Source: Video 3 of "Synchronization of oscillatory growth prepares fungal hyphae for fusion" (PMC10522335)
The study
The authors film fluorescently tagged proteins in living hyphae of the nematode-trapping fungus Arthrobotrys flagrans, to study how hyphae grow and communicate before cell fusion, alone or near another hypha.

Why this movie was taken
It follows a marker of the growth machinery in a single hypha. The hypha expresses chitin synthase B tagged with mCherry (mCherry-ChsB, magenta) from the tubA promoter. ChsB is used as a cargo marker for intracellular transport and is crucial for polarized growth. No mutation or drug treatment is indicated. Hyphae grew on thin low-nutrient agar with 1 µM CaCl2 and were imaged by confocal microscopy (63x oil objective). There is one image panel; a text caption sits beside it at the start, and the image is shown smaller on a black background at the end, so compare sizes using the scale bar. The printed clock runs from 00:00 to 15:00, apparently min:s; the frame interval is not stated. Scale bar 1 µm.

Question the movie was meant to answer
Where is mCherry-ChsB in a growing hypha, and does its distribution or intensity change over time?

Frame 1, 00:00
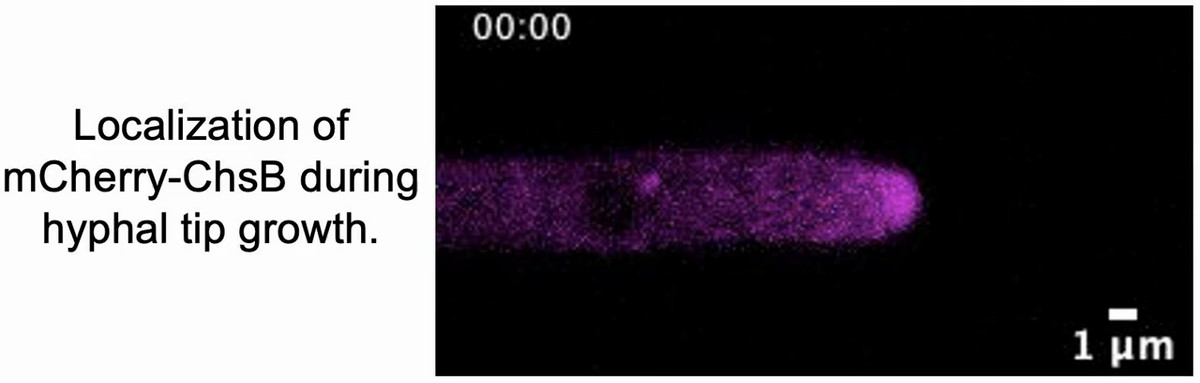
The hypha is a walled, pressurised tube that extends only at its apex, where secretory vesicles deliver new membrane and wall-building enzymes. ChsB, a transmembrane chitin synthase, is one of these cargoes: once inserted in the plasma membrane it spins chitin into the wall. In Aspergillus nidulans, ChsB reaches the tip with the help of kinesin-1 and collects mainly in the Spitzenkörper (PMC4425547); enzyme that diffuses away along the membrane is taken up by an endocytic collar behind the apex, passes through the trans-Golgi and is sent back (PMC5880334). mCherry-ChsB therefore reports where growth machinery is concentrated, and the movie asks whether that supply stays steady or varies as the hypha grows.

At the start, the hypha is already polarised: mCherry-ChsB is enriched in the apical dome of this roughly 3.5 µm wide cell, as a broad cap rather than a sharply separate spot. Fainter, grainy signal fills the cytoplasm behind it, probably vesicles and endomembranes too small to resolve, perhaps raised by expression from the tubA promoter. About 11 µm behind the tip, a rounded compartment excludes ChsB, likely a nucleus or vacuole, with a bright punctum beside it that could be a Golgi or endosomal body. The enrichment suggests a tip equipped to grow, but one frame cannot show extension.

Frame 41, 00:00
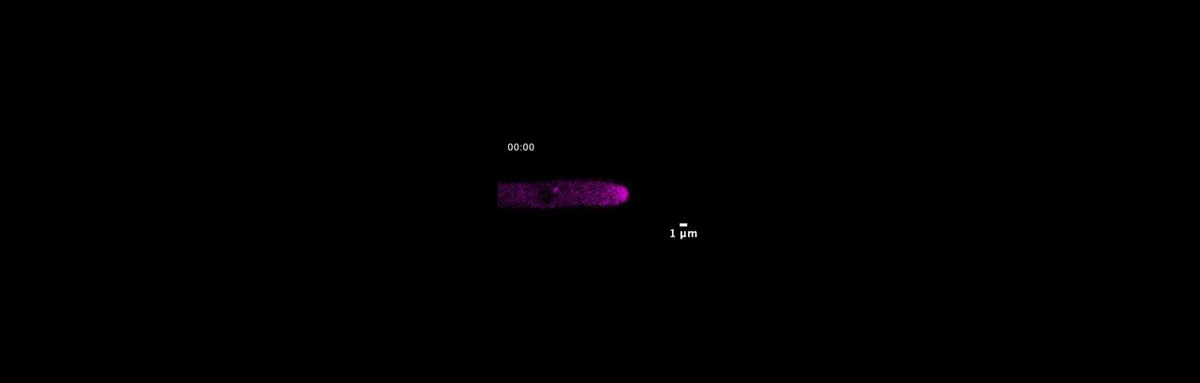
The hypha has not moved on in time: the clock still reads 00:00, and this is the same moment shown at lower magnification, so neither growth nor a change in ChsB supply can be inferred. Measured against the scale bar, the cell keeps its width of roughly 3.5 µm, and the compartment that excludes ChsB, with its bright punctum, still lies about 11 µm behind the apex.

mCherry-ChsB remains concentrated in the apical dome above a weaker cytoplasmic pool. The cap looks more compact and intense here, but that comes from the reduced display rather than from newly delivered enzyme. This pattern is the baseline: if the tip is extending, the dome should advance away from the hyphal shaft while the ChsB cap travels with it, and any real fluctuation in supply should appear as a change in cap brightness relative to the cytoplasm behind.

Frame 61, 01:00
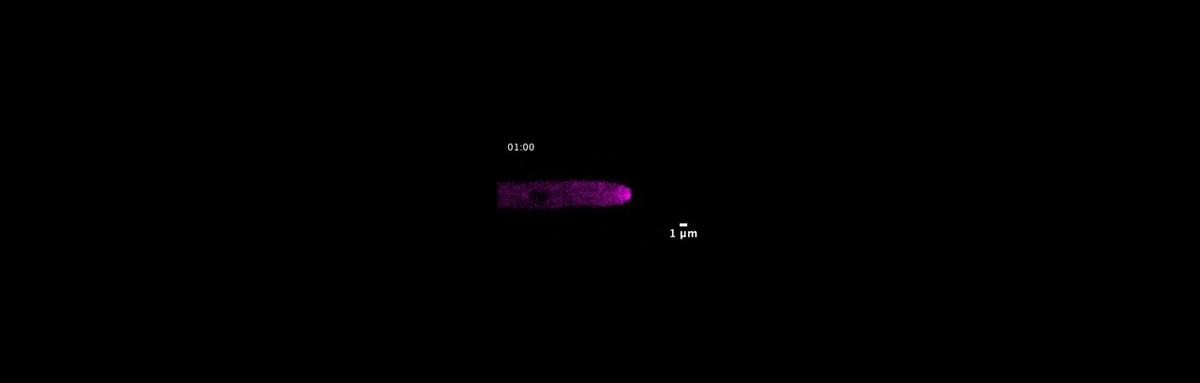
The hypha has probably begun to extend: its apex lies about 0.4 µm farther from the shaft after one minute, while its width stays near 3.5 µm. This is a small step that later frames must confirm, but it fits turgor pushing out a soft apical wall as vesicles add membrane and enzymes.

mCherry-ChsB has moved forward with the apex and is more tightly focused, in a cap about 1.5 µm deep at the end of a more tapered dome. Because the display scale is unchanged, the narrowing is likely real; vesicles may be gathering closer to the fusion site, though a slight focus shift could contribute. The cytoplasmic pool remains, so most ChsB is not drawn into the cap.

The ChsB-excluding compartment now lies about 12 µm behind the apex. It has shifted rearward by roughly 1 µm, more than tip growth explains, suggesting organelle movement. Its neighbouring punctum has disappeared, having moved, dispersed or left the focal plane.

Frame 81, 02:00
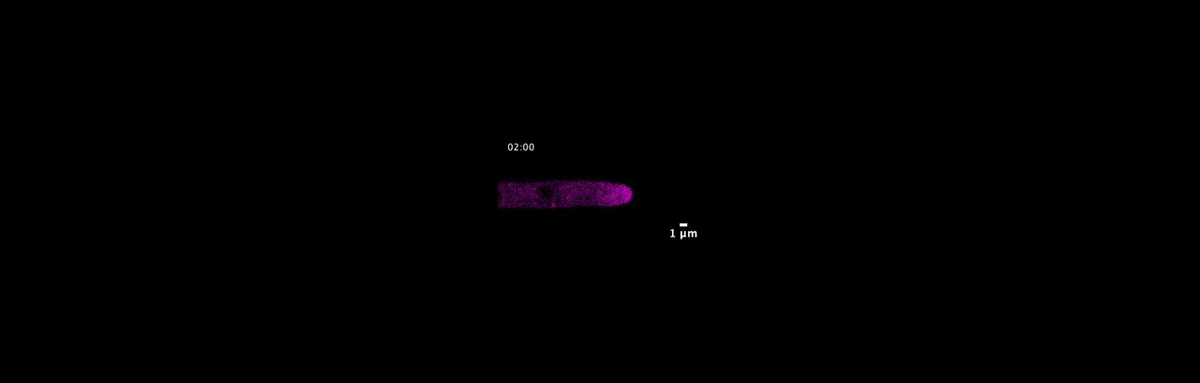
The hypha loosens its apical store of ChsB: the compact, bright cap of 01:00 has become a dimmer gradient reaching about 3–4 µm behind the tip. The cytoplasm farther back dims much less, so photobleaching alone is a poor explanation. Vesicles may have fused in a burst without being replaced as fast, or cargo may have spread back into the subapex. The dome is also blunter, so a small focus change could contribute. Broad, then focused, then broad again hints at a fluctuating supply, but one such change does not establish a rhythm.

The apex advances only about 0.2 µm, near the limit of measurement, so growth is slow at most and any link between cap strength and extension remains open.

The ChsB-excluding compartment has moved about 0.8 µm tipward, largely reversing its earlier retreat. This favours back-and-forth organelle motion. A punctum lies beside it near the lateral cortex, though it need not be the one seen at the start.

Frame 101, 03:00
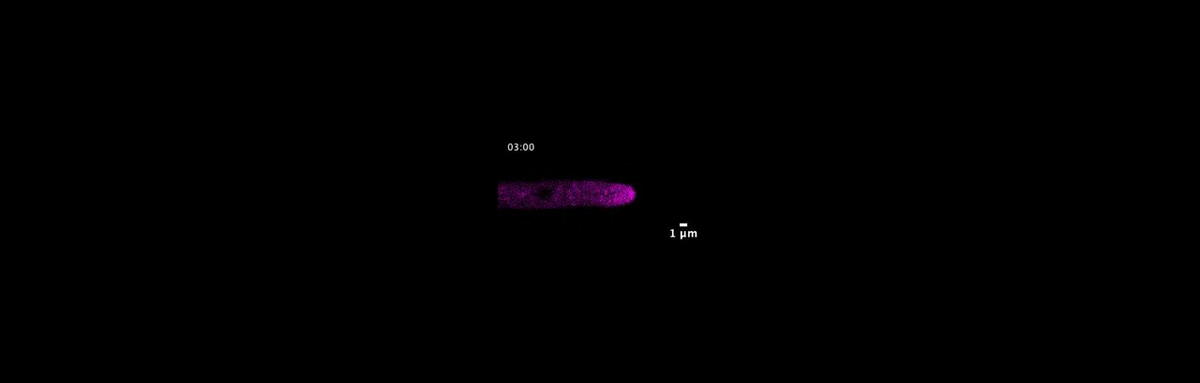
The hypha refills its apical pool of ChsB and then starts to let it spread again, all within this minute. mCherry-ChsB brightens at the apex to a new, modest maximum at 02:30, then dims slightly by 03:00, leaving a grainy gradient about 3 µm deep that is less compact than the cap at 01:00. Delivery of vesicles probably overtook fusion and endocytic removal for about half a minute, after which cargo spread back along the dome. Recovery without a matching loss from the shaft cytoplasm argues against bleaching as the cause of the earlier dimming, but a focus change is still possible. Two maxima, about 1.5–2 minutes apart, fit a fluctuating supply, though the timing is not yet a rhythm.

The apex advances about 0.35 µm in two similar steps, making 0.9 µm since the start, so slow growth is now convincing.

The ChsB-excluding compartment drifts about 0.3 µm rearward, lying some 12 µm behind the apex. The punctum near the lateral cortex is gone, and another bright spot shows behind the compartment at 02:30, consistent with mobile or transient endomembrane bodies.

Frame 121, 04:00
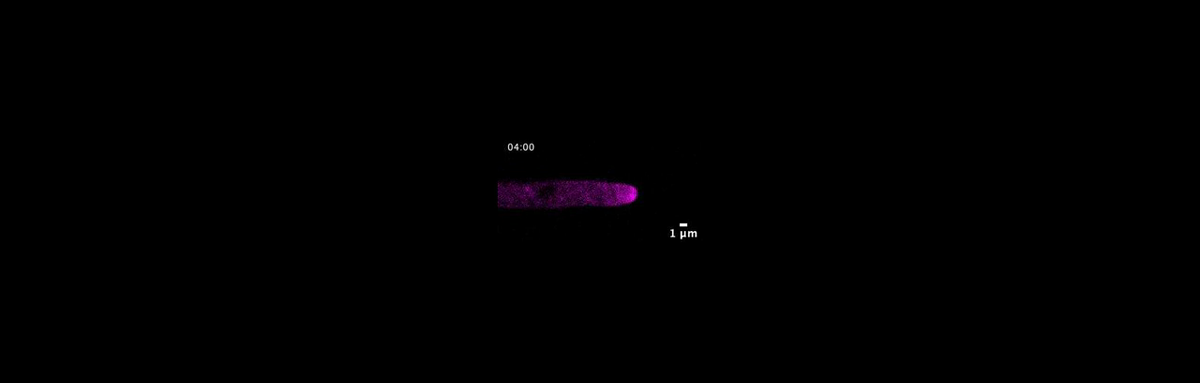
The hypha lets its apical ChsB store loosen a little further and then rebuilds it, more sharply polarised than a minute ago. mCherry-ChsB reaches a shallow minimum at 03:30, when it is spread almost evenly over the last 3 µm, then brightens at 04:00 in the last 1 µm or so while the zone 2–5 µm behind dims. Vesicles there have probably been carried forward into the cap. Opposite changes at apex and subapex make uniform bleaching an unlikely cause, but a small focus change could contribute. Loosening at 02:00 and again at 03:30, each followed by refocusing, suggests repeated cycles, though no regular period is established.

The apex advances about 0.3 µm, in line with the earlier slow steps, and a little less of it falls in the loosened half-minute, a difference too small to interpret.

The ChsB-excluding compartment barely moves and stays about 12 µm behind the tip, its outline now less distinct.

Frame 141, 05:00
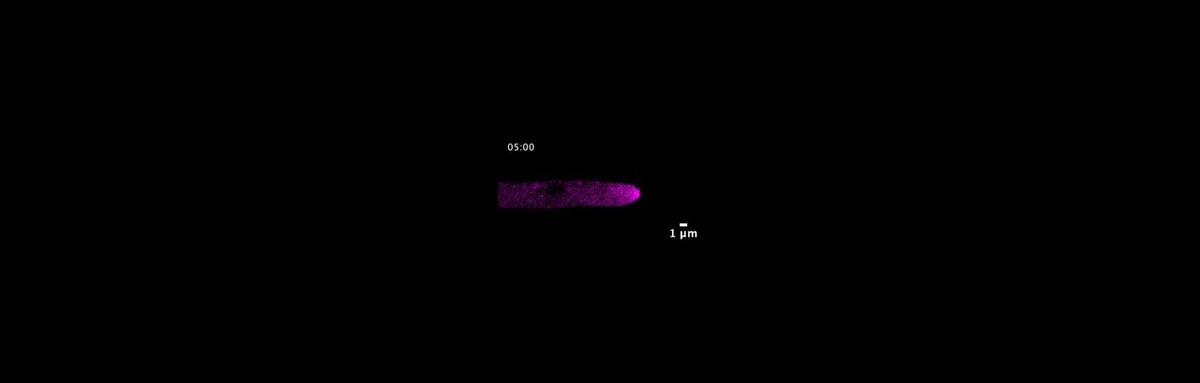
The hypha is concentrating its growth machinery at the extreme apex while it continues to extend. mCherry-ChsB first narrows to the very end of the dome, then brightens there, with a gradient reaching about 3 µm back. Vesicle delivery has probably kept ahead of fusion and endocytic removal. Meanwhile the shaft cytoplasm stays similar or dims slightly, so a general rise in signal is an unlikely explanation.

The dome tapers again, as it did with the focused cap at 01:00. More focused exocytosis could confine wall expansion to a smaller area, although a focus shift could also change the apparent shape. The apex advances about 0.4–0.5 µm in two similar steps, roughly 1.7 µm in total; any speed-up over the previous minute is within measurement error.

The ChsB-excluding compartment moves about 1.2 µm tipward, mostly in the first half-minute, then nearly stops about 11.5 µm behind the apex. It outpaces the tip, so it probably moves by active transport or cytoplasmic flow.

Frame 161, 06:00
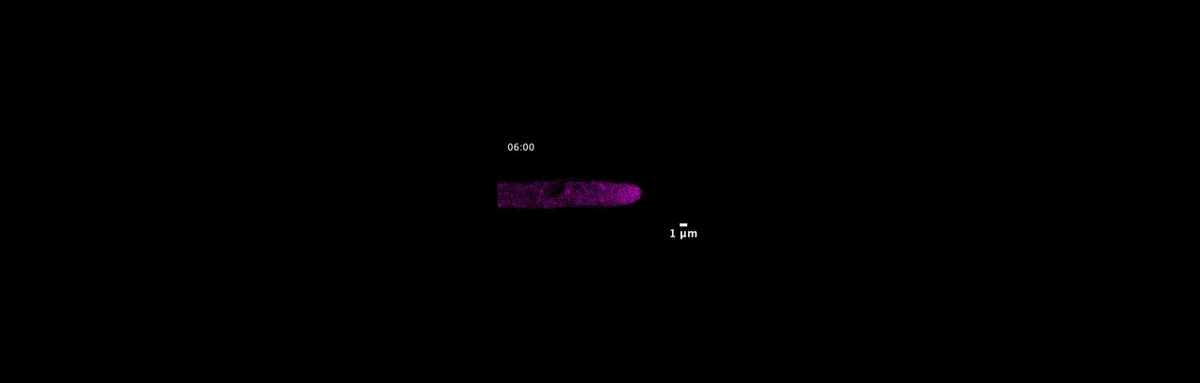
The hypha loosens its apical ChsB store again, and its extension almost stalls as it does so. The bright focus at the extreme apex at 05:00 first gives way at 05:30 to a zone that is brightest 1–2 µm behind the apex, then to a dim, even band filling the last 3 µm or so, the weakest cap so far. The shaft cytoplasm keeps roughly its earlier brightness, so general bleaching is unlikely. Because the apical micrometre dims before the zone behind it, cargo has probably spread rearward after vesicle fusion, with endocytic removal or slower delivery also possible. Maxima near 01:00, 02:30 and 05:00 put successive store build-ups about 1.5–2.5 minutes apart, too few to prove an oscillation.

The dome is blunter again, as at 02:00, perhaps because exocytosis is less tightly focused. The ChsB-excluding compartment also looks sharper, so a focus shift could contribute.

The apex advances only about 0.1 µm, against 0.4 µm in the previous minute. Growth may therefore slow when the store disperses, though a dimmer tip is also harder to locate. The compartment stays nearly still, and a smaller ChsB-poor region appears about 3 µm tipward of it, possibly a vacuole entering the focal plane.

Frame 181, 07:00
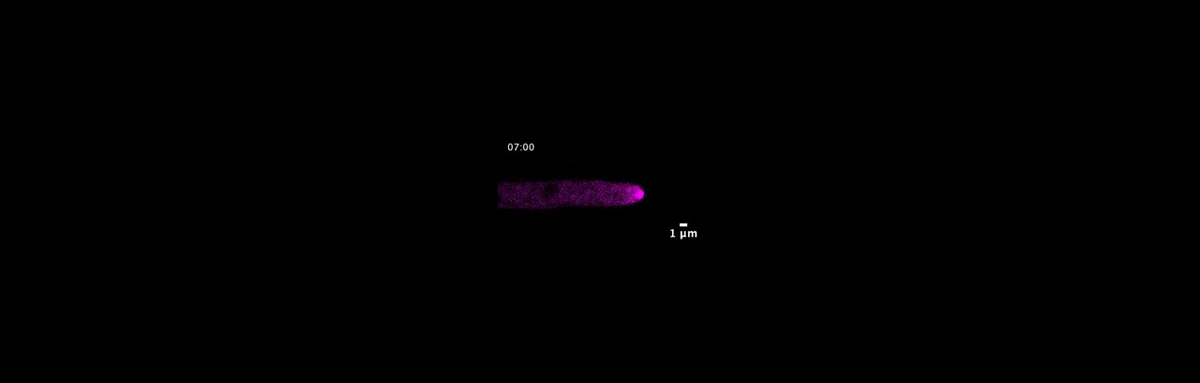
The hypha rapidly refills its apical store of ChsB and speeds up again. mCherry-ChsB first collects in a thin crescent at the extreme apex, then brightens into a compact cap about 1.5 µm deep, while the subapical zone behind it dims. Vesicles just behind the tip have probably moved forward and concentrated faster than fusion and endocytosis remove them. The opposite changes at tip and subapex argue against a general rise in signal, although a focus shift could contribute.

This bright cap comes two minutes after the one at 05:00, in line with the 1.5–2.5 minute gaps between earlier maxima, so the store may be pulsing rather than varying at random.

The dome tapers again with the focused cap, strengthening that association. The apex advances about 0.4 µm, more of it in the second half-minute as the cap brightens, after the near-stall of the previous minute. Extension and store thus recover together here, though a brighter tip could slightly exaggerate the step.

The ChsB-excluding compartment slips about 0.8 µm rearward, then stops and becomes fainter. The smaller ChsB-poor region is no longer distinct.

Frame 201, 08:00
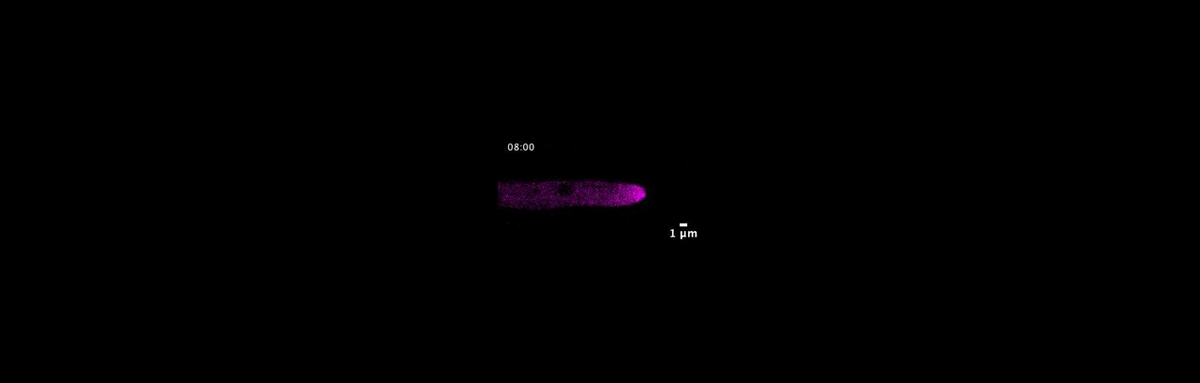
The hypha brings its apical ChsB store to a peak and then begins to loosen it. At 07:30 mCherry-ChsB is stronger at the extreme apex than at any time before, while a gradient already spreads 3–4 µm back; by 08:00 the apical micrometre has dimmed and the brightest zone lies 1–2 µm behind it. Because the subapex fills before the tip fades, a burst of fusion alone is a poor explanation. Cargo may be spreading rearward in the membrane or being recycled, or new vesicles may be arriving behind the tip; a focus change remains possible. In A. nidulans, ChsB that diffuses away from the apex is retrieved by a subapical endocytic collar (PMC5880334), which would suit this order of events.

The apex advances about 0.2 µm, roughly 2.2 µm in total, about half the step of the previous minute even though the store is near its highest.

The ChsB-excluding compartment reverses and moves almost 2 µm tipward, faster in the second half-minute, to about 11 µm behind the apex. It looks obliquely stretched midway, then rounder, suggesting a deformable organelle pulled by motors or carried by cytoplasmic flow.

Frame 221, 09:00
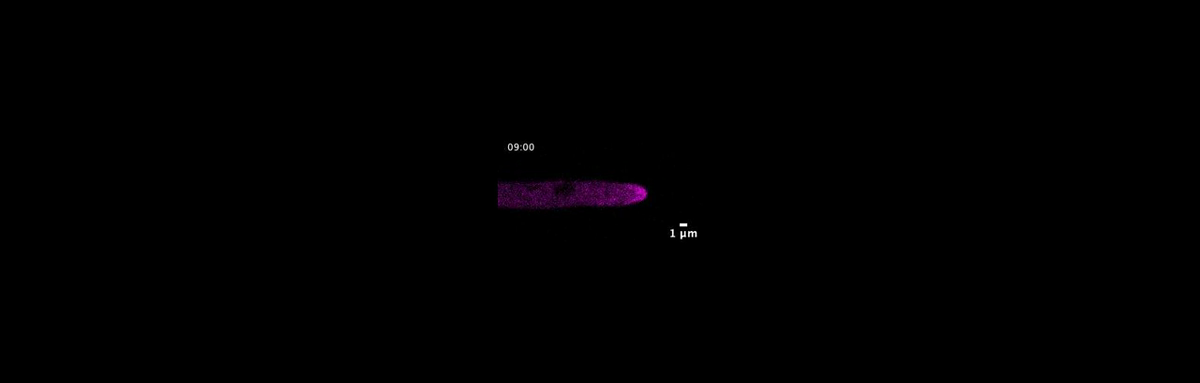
The hypha finishes loosening its apical ChsB store and then begins to refocus it. mCherry-ChsB first dims into a grainy gradient about 3–4 µm deep, reaching a minimum at 08:30. It then withdraws to a narrow zone at the extreme apex while the signal just behind the tip falls, though this new cap is much weaker than the one at 07:00–07:30. Vesicles may be gathering at the tip again, or subapical cargo may be clearing faster than apical cargo; a focus change is still possible. This minimum comes 2.5 minutes after the one at 06:00, close to the spacing of the earlier maxima.

The dome keeps a slightly tapered outline as ChsB refocuses. The apex advances about 0.2 µm, somewhat more of it before the refocusing, but this is too near the measurement limit to show a pause.

The ChsB-excluding compartment stops its tipward run about 11 µm behind the apex and becomes wider and less distinct, having deformed or partly left the focal plane.

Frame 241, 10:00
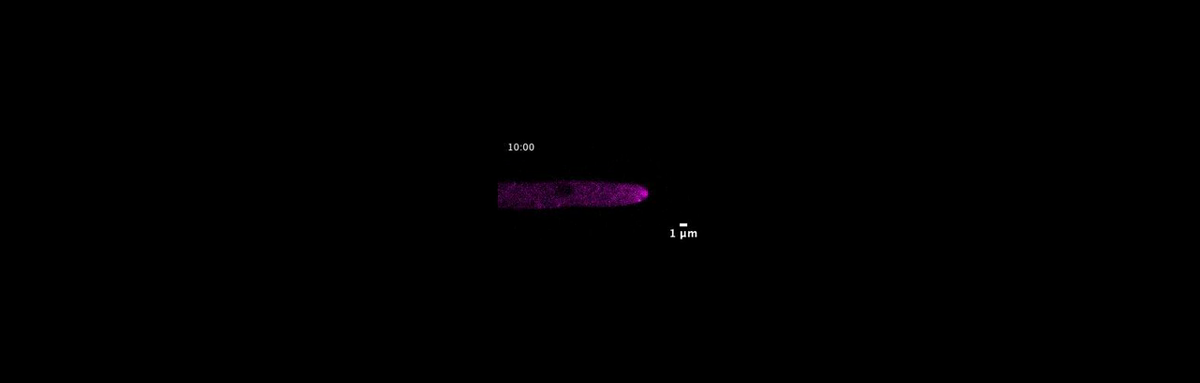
The hypha builds a weak apical ChsB store and begins to lose it again within the minute. mCherry-ChsB brightens across the end of the dome to a modest maximum at 09:30, with a gradient still reaching about 3 µm back; by 10:00 it has dimmed and shrunk to a small focus in the last 1 µm. The whole dome carries less ChsB than at 09:30 while the shaft cytoplasm changes little, so removal has probably overtaken a meagre supply, though a focus shift remains possible. Even this weak maximum falls about 2–2.5 minutes after the one at 07:00–07:30, so the timing of the cycle seems steadier than its strength.

The dome narrows slightly as the focus shrinks. A punctum appears on its flank about 1 µm behind the apex, perhaps a vesicle cluster or endocytic patch. The apex advances about 0.2 µm, almost all of it in the second half-minute.

The ChsB-excluding compartment slips about 0.8 µm rearward, then returns and looks more compact. This reversal fits two-way motor transport or shifting cytoplasmic flow rather than drift with the tip.

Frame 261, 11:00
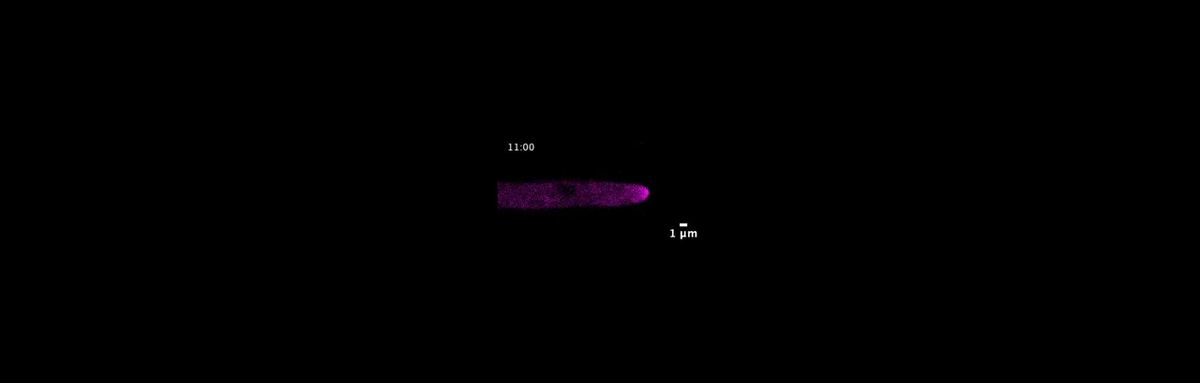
The hypha passes through another low point in its apical ChsB store and then refocuses it. At 10:30 mCherry-ChsB is spread dimly and almost evenly over the last 3 µm; by 11:00 it has gathered into a narrow cap in the last 1–1.5 µm while the zone 2–4 µm back dims. The total in the dome hardly changes, so vesicles have probably been drawn forward rather than newly supplied, though a focus shift could contribute. This minimum follows the one at 08:30 by about two minutes, again supporting repeated cycles of loosening and refocusing.

The dome tapers similarly in the loose and the focused state, so its shape does not reliably follow the cap. The flank punctum is no longer separate; it may have fused, moved or merged into the brighter cap.

The apex advances only 0.1–0.2 µm in two small steps, whether the store is weak or refocusing. The ChsB-excluding compartment stays about 11 µm behind it, with a more diffuse edge.

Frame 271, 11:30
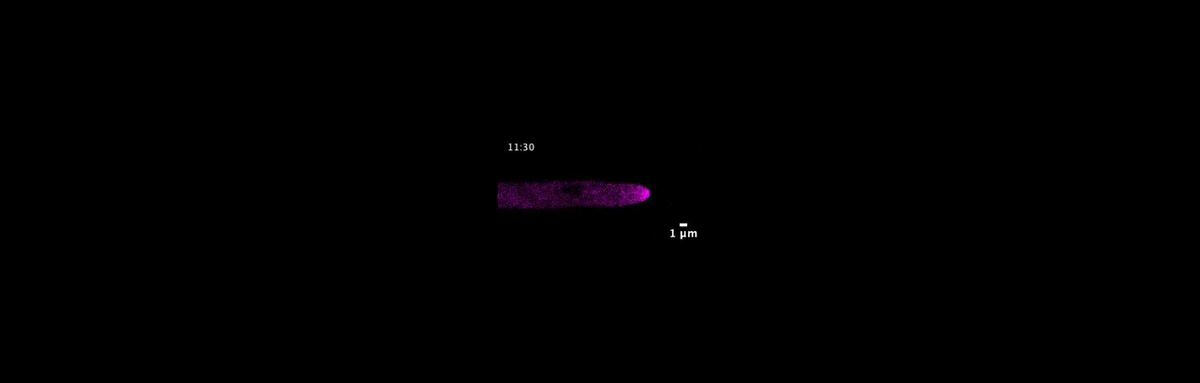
The hypha is still adding to its apical ChsB store. Over this half-minute mCherry-ChsB brightens through the last 2 µm or so of the dome and is strongest at the extreme apex, with a fainter gradient reaching about 4 µm back. The shaft cytoplasm stays similar, so vesicle delivery or retention at the tip has probably outpaced fusion and endocytic removal, though a small focus shift could contribute. The total in the dome now rises and the near subapex does not empty, unlike the refilling at 07:00, which suggests that cargo is also arriving from farther back. This build-up has been under way since the minimum at 10:30.

The apex advances at most about 0.15 µm, near the measurement limit, so the larger store brings no clear speed-up.

The ChsB-excluding compartment stretches along the hyphal axis, its centre shifting about 0.5–0.8 µm tipward. It now looks like two joined dark lobes, perhaps one organelle being pulled or two lying side by side.

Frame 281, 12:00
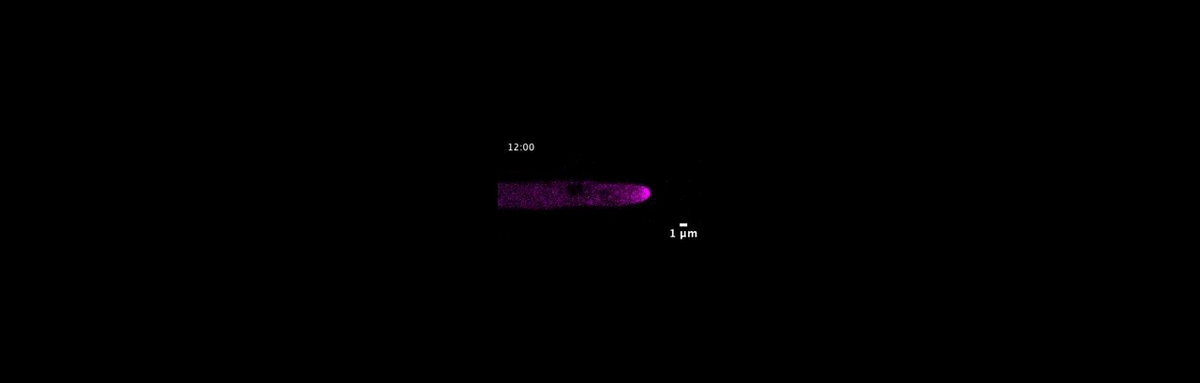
The hypha completes its apical ChsB store and packs it tightly against the growing point. mCherry-ChsB is now strongest in the last 1–1.5 µm of the dome, where it brightens further, while a weaker gradient still reaches about 4 µm back. Shaft cytoplasm changes little, so vesicles already in the dome have probably moved forward, with continued arrival from behind keeping the subapex from emptying; a slight focus shift could contribute. The store has been building for about 1.5 minutes, as it did before the maxima at 05:00 and 07:30, and this maximum comes 2.5 minutes after the weak one at 09:30.

The apex advances less than 0.1 µm in this half-minute, too little to call a pause, and the stronger store again brings no visible speed-up.

The ChsB-excluding compartment becomes compact again, its rear lobe gone and its centre about 10 µm behind the apex. This favours one deformable organelle drawing in its trailing end, although a second could have left focus.

